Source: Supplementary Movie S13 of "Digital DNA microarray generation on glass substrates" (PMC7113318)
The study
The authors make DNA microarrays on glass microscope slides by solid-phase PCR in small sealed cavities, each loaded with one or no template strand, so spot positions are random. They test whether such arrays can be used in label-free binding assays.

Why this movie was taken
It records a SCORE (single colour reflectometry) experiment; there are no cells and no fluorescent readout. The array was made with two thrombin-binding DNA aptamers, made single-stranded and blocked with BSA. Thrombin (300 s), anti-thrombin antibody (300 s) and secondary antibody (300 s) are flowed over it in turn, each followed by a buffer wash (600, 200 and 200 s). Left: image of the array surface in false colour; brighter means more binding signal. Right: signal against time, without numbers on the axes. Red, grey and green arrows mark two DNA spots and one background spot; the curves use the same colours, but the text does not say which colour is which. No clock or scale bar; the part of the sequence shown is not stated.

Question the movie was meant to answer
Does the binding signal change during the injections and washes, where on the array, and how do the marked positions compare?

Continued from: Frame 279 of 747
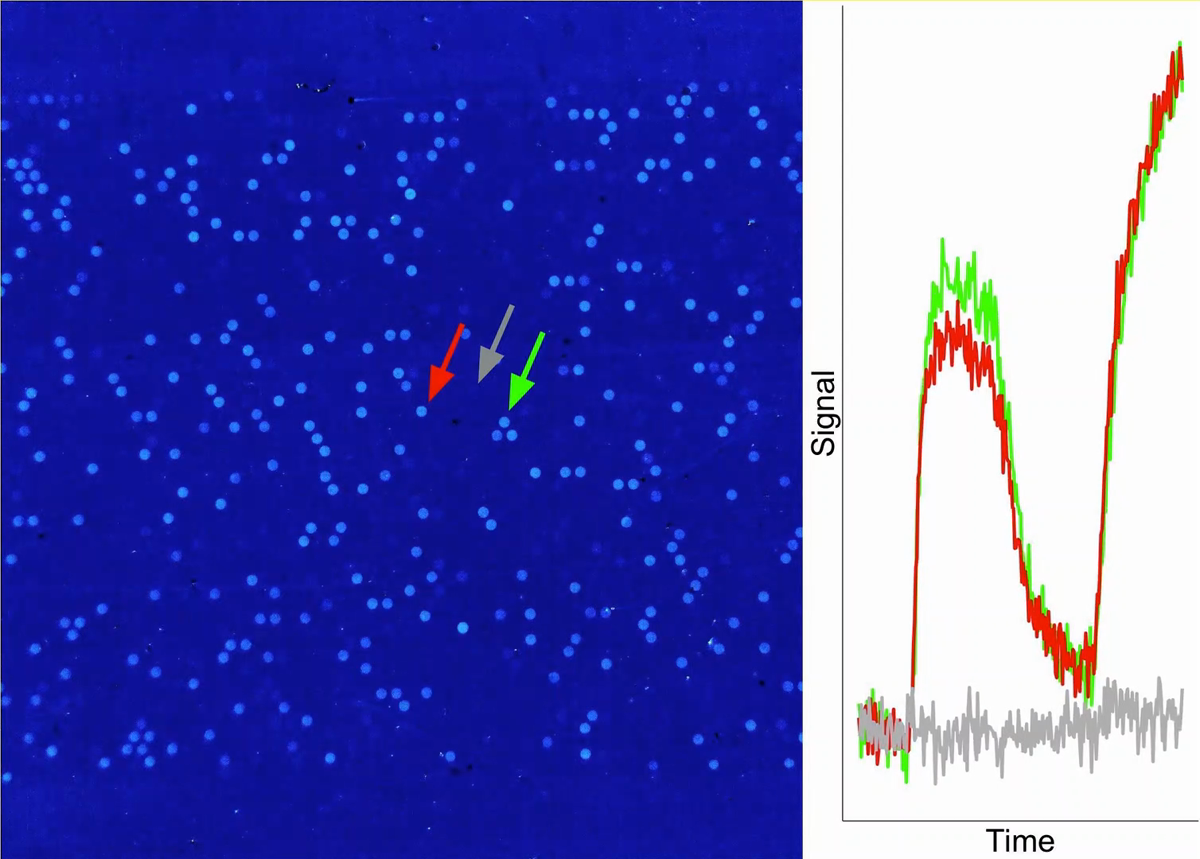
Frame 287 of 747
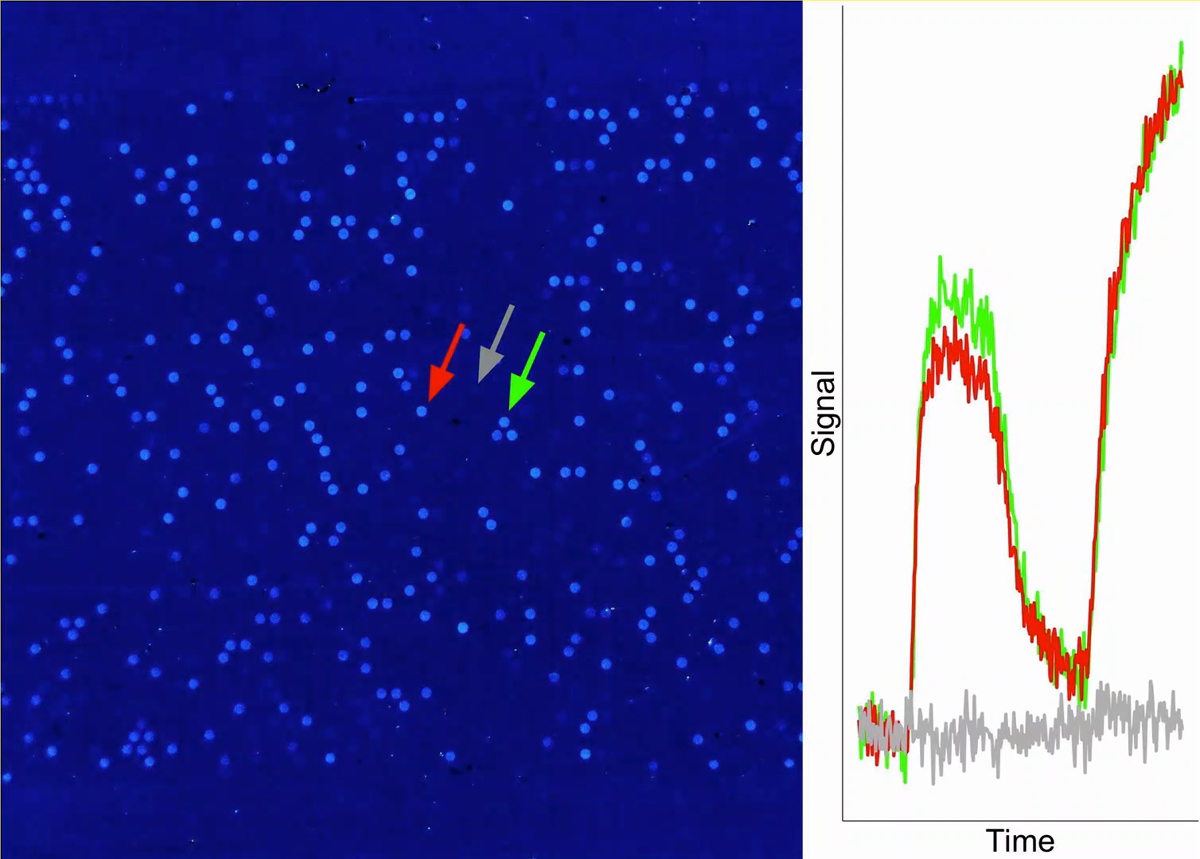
The DNA spots keep their antibody load and gain little more, so binding is probably nearing its limit or running short of free antibody. Measured against the thrombin peak, because the unnumbered axis has rescaled slightly, the isolated spot's curve is almost level. The clustered spot still edges up, but its highest value is a single last point within the scatter. The two spots remain indistinguishable.

The surface between spots darkens further and the spots dim with it, yet neither DNA curve falls and the background curve shows no matching drop. This strengthens the reading that antibody solution is giving way to buffer, lowering the bulk refractive index while bound protein stays put; a change in image scaling remains possible.

If the wash has begun, the antibody is not coming off quickly. Each IgG has two binding arms and could bridge neighbouring thrombins, which would slow its release, but this stretch is too short to compare with thrombin's steep loss.

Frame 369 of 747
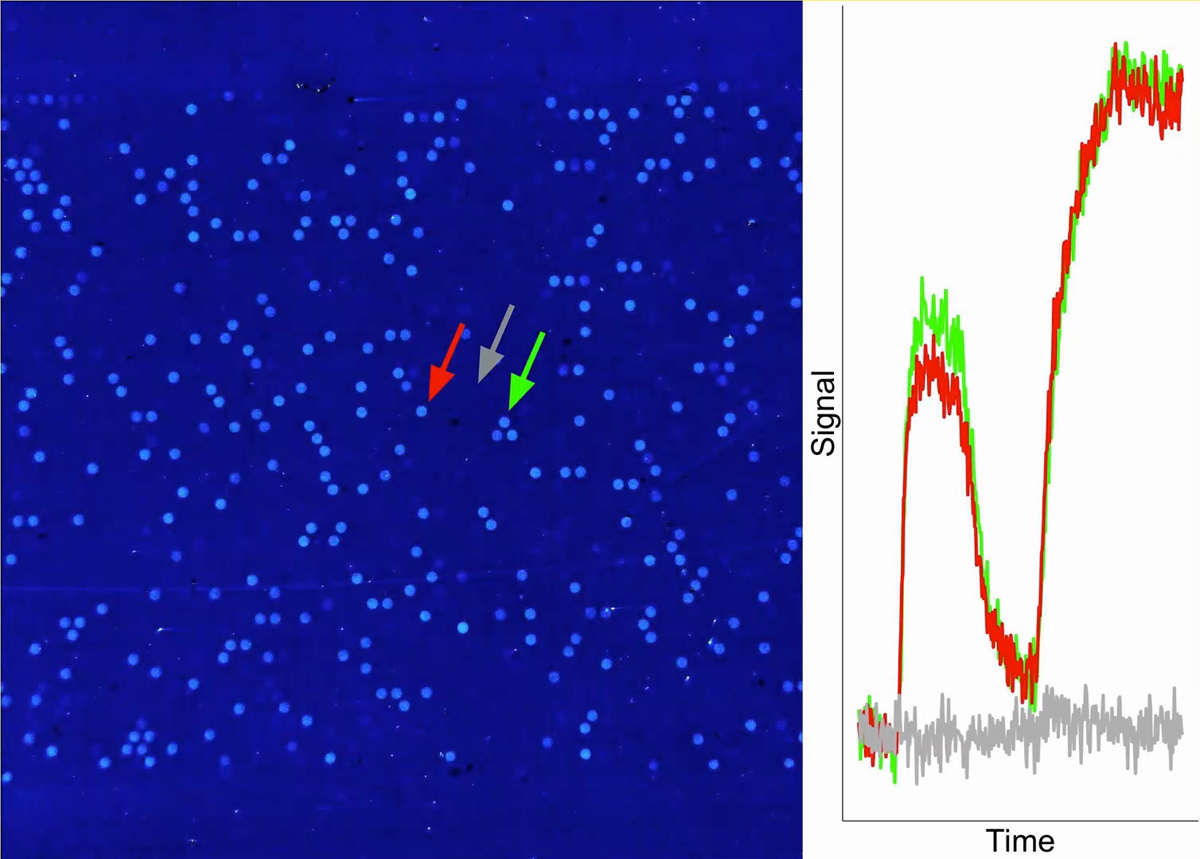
The DNA spots now hold a nearly stable load of what is most likely anti-thrombin antibody, while buffer probably clears unbound antibody. Both marked DNA spots top out early in this interval, then sag by only about 5%. Over a similar length of trace, they had lost most of their thrombin in the first wash, so the antibody layer is much longer-lived. This fits the tightly held thrombin fraction acting as anchor and two-armed IgGs linking neighbouring thrombins. Direct binding of antibody to DNA is a weaker explanation, because the DNA spots that had lost their thrombin remain nearly empty.

The isolated spot ends slightly lower, but the gap barely exceeds the scatter. The background position's small earlier rise has largely faded, suggesting weak adsorption or a bulk effect rather than lasting antibody on the BSA-blocked glass.

Late in the interval, the whole surface brightens again, as it did during earlier injections. Secondary antibody solution may be arriving, but neither DNA curve shows a clear new rise, so its binding is not yet established.

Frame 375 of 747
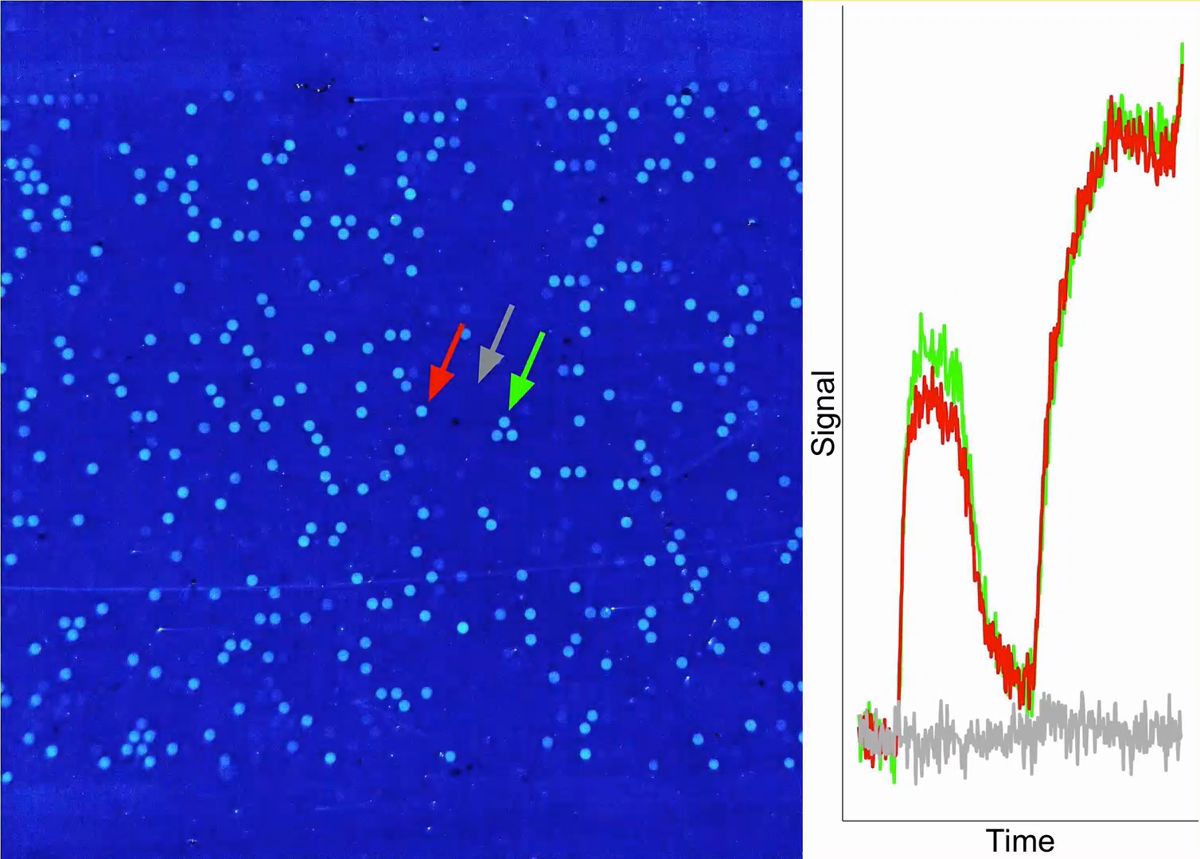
The DNA spots have begun a third layer of binding, most likely secondary antibody docking onto the anti-thrombin antibody already held there. After the slight sag of the wash, both marked DNA spots turn up abruptly and together, gaining roughly 15–20% of their previous load within a few frames, well beyond the scatter and with no slowing yet. The background position stays at baseline, so the new protein follows the spots that already carry antibody.

The surface between spots brightened just before the curves rose and is brighter still now, which supports my earlier suggestion that a new solution was arriving.

The steep start fits many exposed sites on the primary antibody, since secondary antibodies are often polyclonal and several can bind one IgG. This supports antibody as the second layer, most likely anchored by thrombin, since DNA spots that had lost thrombin took up little of it. The clustered spot's small lead rests on the last points only.

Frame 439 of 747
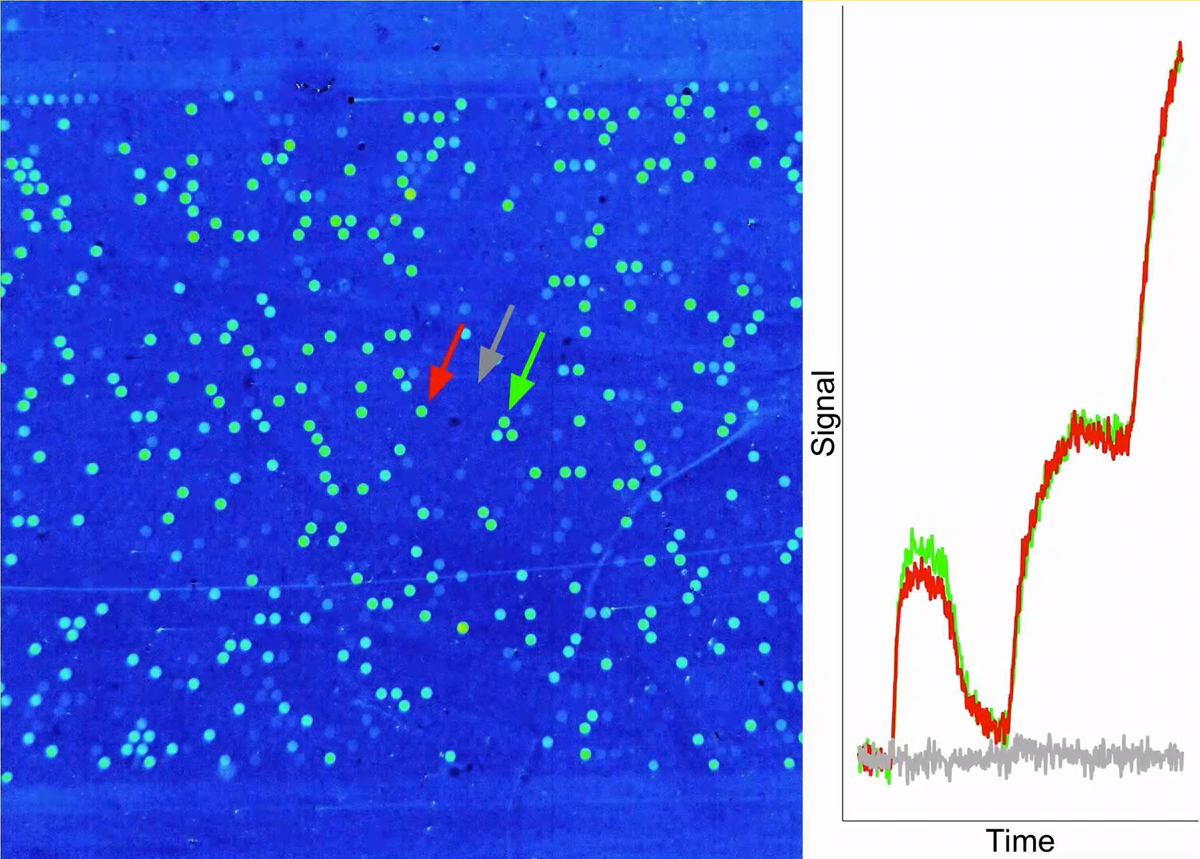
The DNA spots keep loading what is most likely secondary antibody, and this third layer more than doubles the signal they held before it. Both marked DNA spots climb steeply and then bend into a slower rise, reaching about 2.2 times the wash plateau without levelling off. The early sites are probably filling, leaving fewer or more crowded ones.

This gain is about a third larger than the first antibody's. If both are IgGs of similar mass, more than one secondary antibody binds each primary on average, which strengthens the case for an amplifying antibody stack. The two spots overlap again, so the clustered spot's brief lead was noise.

The background position stays at baseline, yet fainter spots now stand out at other lattice sites, with roughly a tenth of the bright spots' signal. Most are the DNA spots that captured thrombin strongly at first and then lost it, so shortage of DNA does not explain their faintness. Traces of retained thrombin and primary antibody, amplified by this layer, are likely; slight sticking of antibody to DNA would look similar. Bright spots also differ in strength, consistent with unequal DNA or antibody delivery.

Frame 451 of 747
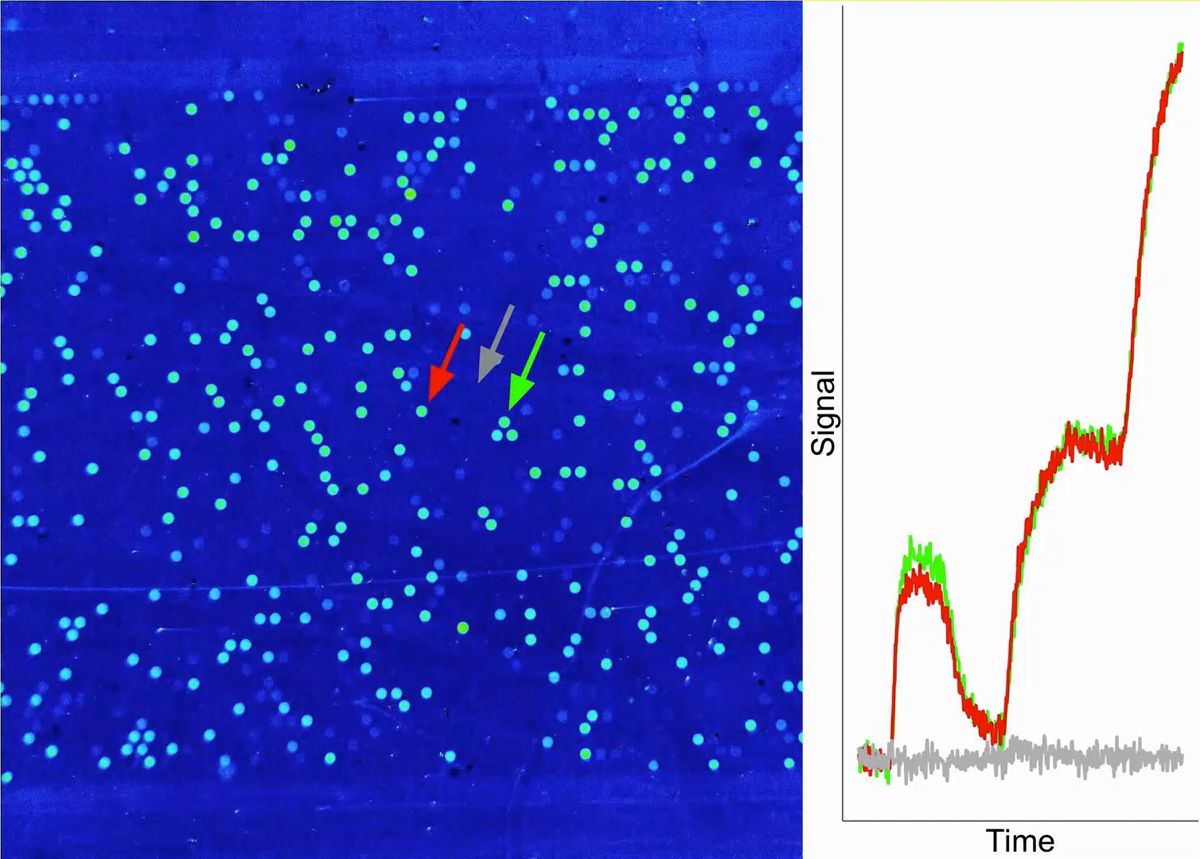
The DNA spots are still gaining what is most likely secondary antibody, but slowly, while the solution above them probably begins to give way to buffer. Measured against the preceding wash plateau, because the axis has rescaled again, both marked DNA spots add only a few percent, reaching about 2.25 times that level. They remain indistinguishable and have not clearly levelled off.

The surface between spots darkens steadily and almost together across the array, unlike the arrival of thrombin, which showed first on one side. The bright spots dim too, yet neither DNA curve falls and the background curve stays flat. As at the end of the primary antibody step, this suggests a falling bulk refractive index rather than protein leaving, although image rescaling could contribute.

The fainter lattice spots remain visible as their surroundings darken, so they probably hold some protein too. Whether the secondary layer survives washing is not yet tested.

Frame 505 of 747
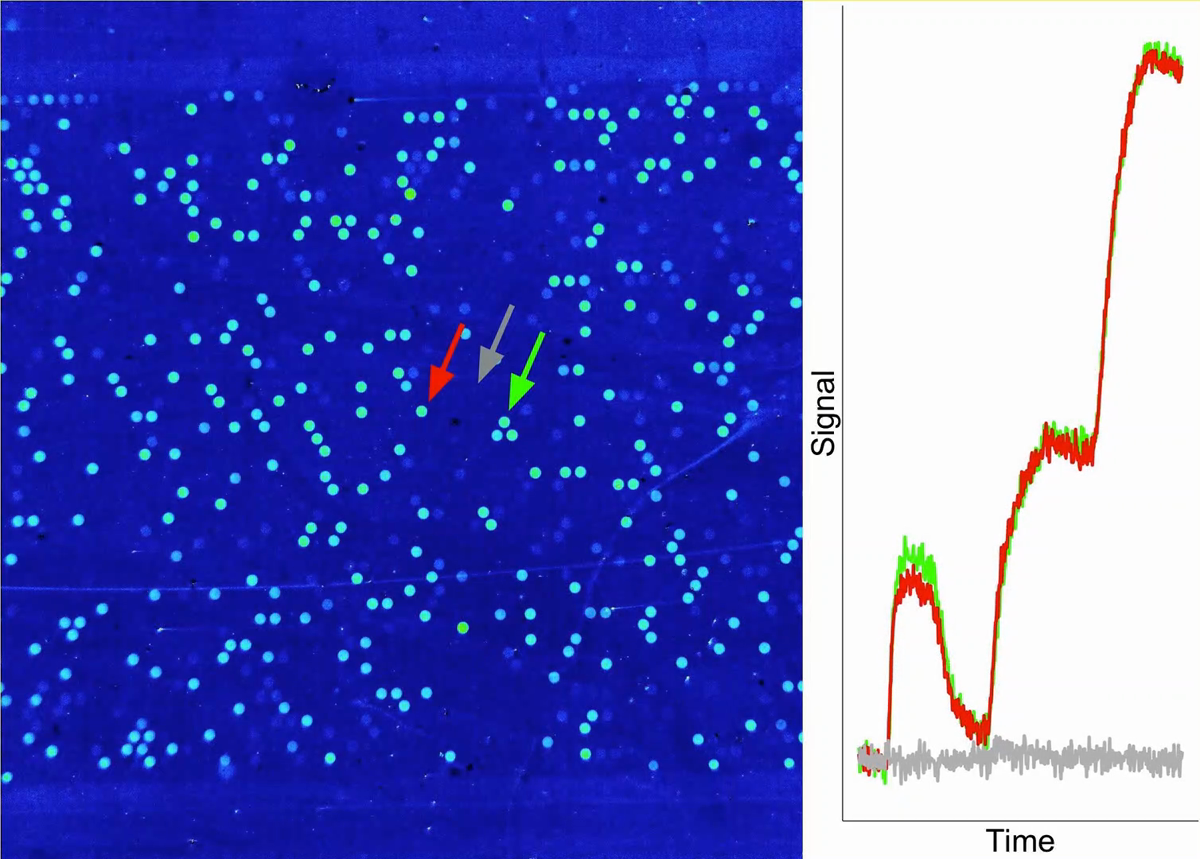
The DNA spots have stopped gaining protein and now keep nearly all of what is most likely the secondary antibody layer, as buffer presumably replaces the antibody solution. Both marked DNA spots level off early in this interval, then slip by only about 2–3%. Even if all of that were secondary antibody, it would be roughly 5% of that layer, so the third layer passes its first test of washing. Two-armed binding and links between several antibodies in a dense stack probably slow release.

The small loss could come from any layer, since a departing thrombin or primary antibody would take its partners along. The isolated spot ends slightly lower, as in the previous wash, but the gap is still close to the scatter.

The background position stays at baseline, and the irregular pattern, including the fainter lattice spots, persists. The surface between spots darkens little further, suggesting that most of the bulk solution change is over.

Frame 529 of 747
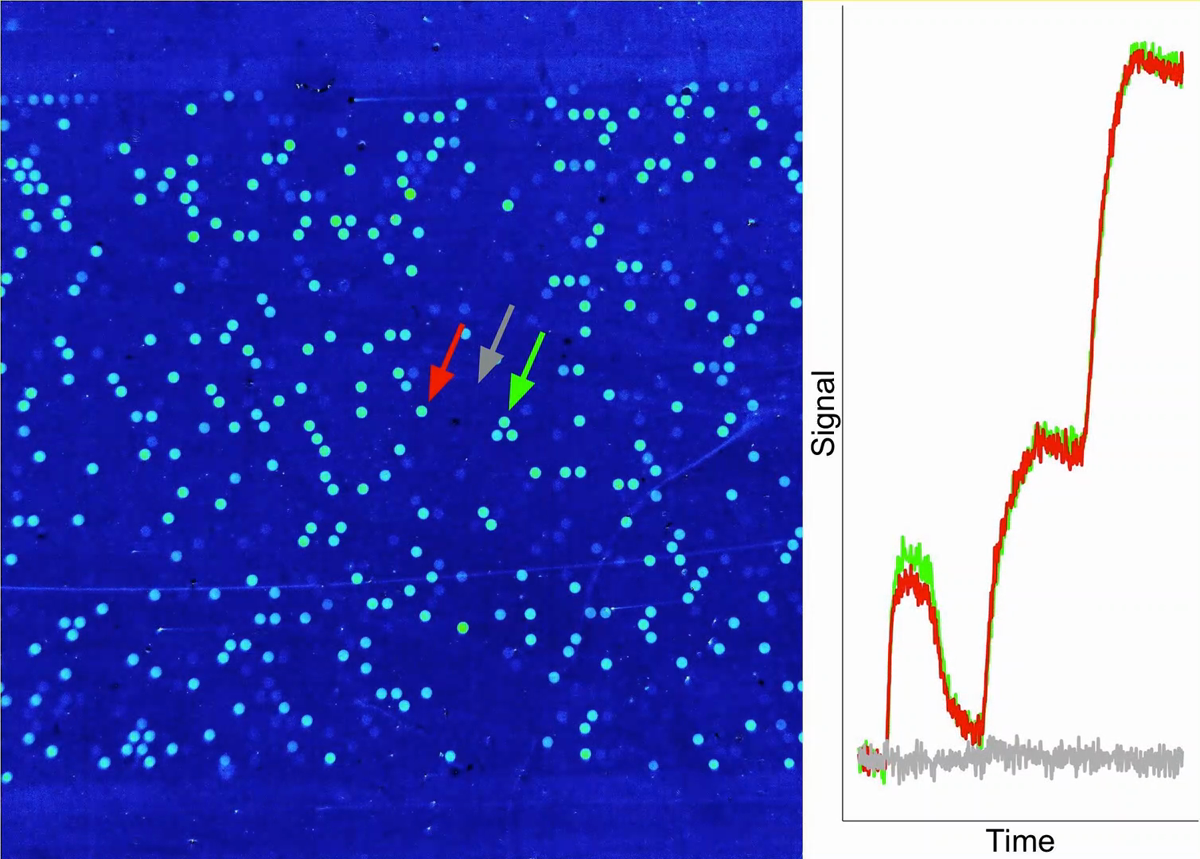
The three-layer protein stack on the DNA spots is holding: both marked DNA spots stay on their plateau, with no drop beyond the small slip already noted, while buffer presumably keeps flowing. The plateau now spans about as much of the trace as the wash after the primary antibody, yet the total loss is still only about 2–3%, compared with about 5% then. The taller stack is therefore at least as durable, perhaps because secondary antibodies crosslink neighbouring primaries, although both losses are close to the scatter. With no sustained decline visible, the tightly held thrombin fraction that probably anchors the stack is not measurably leaving, unlike the thrombin lost quickly in the first wash.

The isolated spot remains marginally lower, which is still too small a gap to show different retention. The background position stays at baseline, and both the bright and fainter lattice spots persist. This stretch adds nothing on the anchor, but the weak signal at DNA spots that had lost their thrombin already favours thrombin over the DNA itself.

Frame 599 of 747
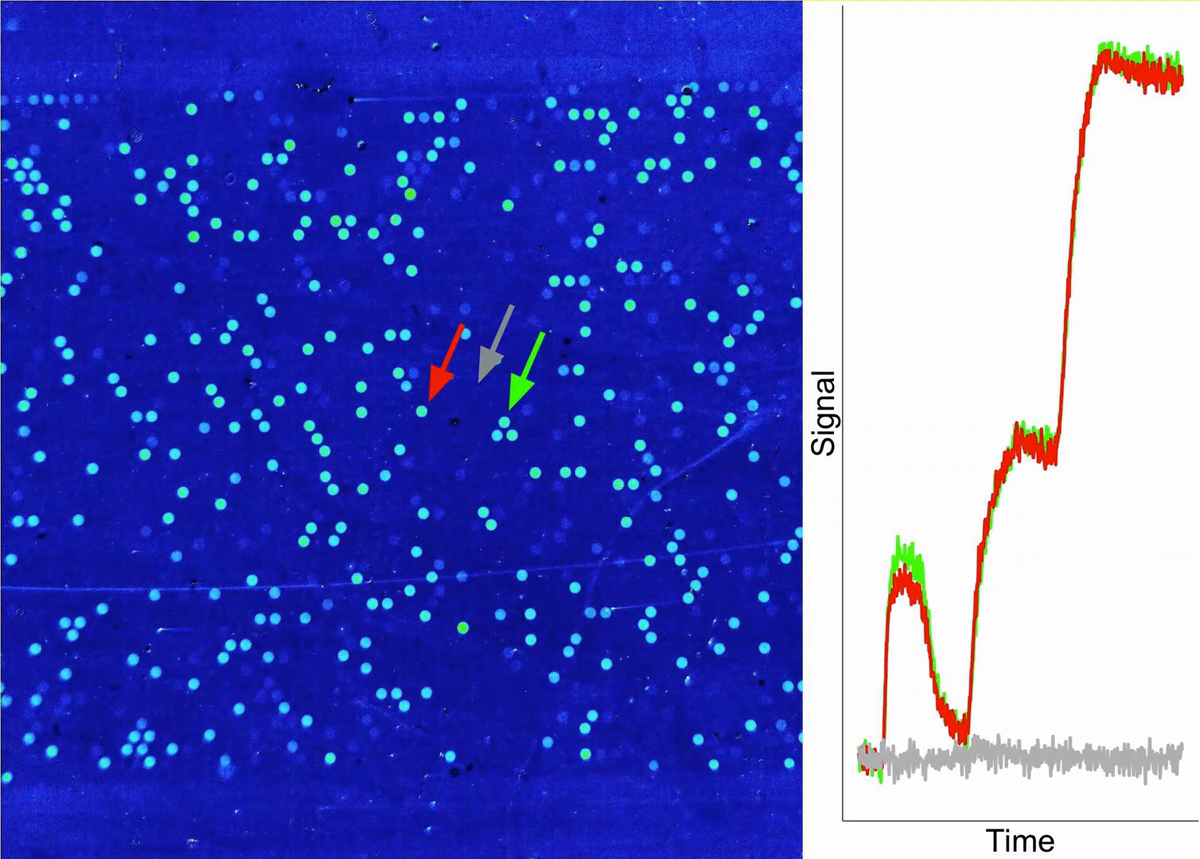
The antibody stack on the DNA spots is slowly losing a little protein, while nearly all of it survives prolonged washing. Both marked DNA spots continue a gentle decline, now about 3–4% below their peak, so my earlier remark that no sustained decline was visible no longer holds. The background position stays flat, so shared drift is an unlikely cause, and slow release from any layer is more plausible.

This plateau now occupies about twice as much of the trace as the wash after the primary antibody, yet the loss is still smaller. That strengthens the case that the completed stack is at least as durable, probably through two-armed binding and crosslinking. Because both washes are listed as 200 s, recording probably continued past the final wash, or the displayed time is uneven.

The isolated spot stays about 1% lower, too little to establish different retention. The bright spots keep their strength, but the fainter lattice spots have dimmed by roughly a tenth since early in the plateau, so their sparse antibody is probably held less firmly.

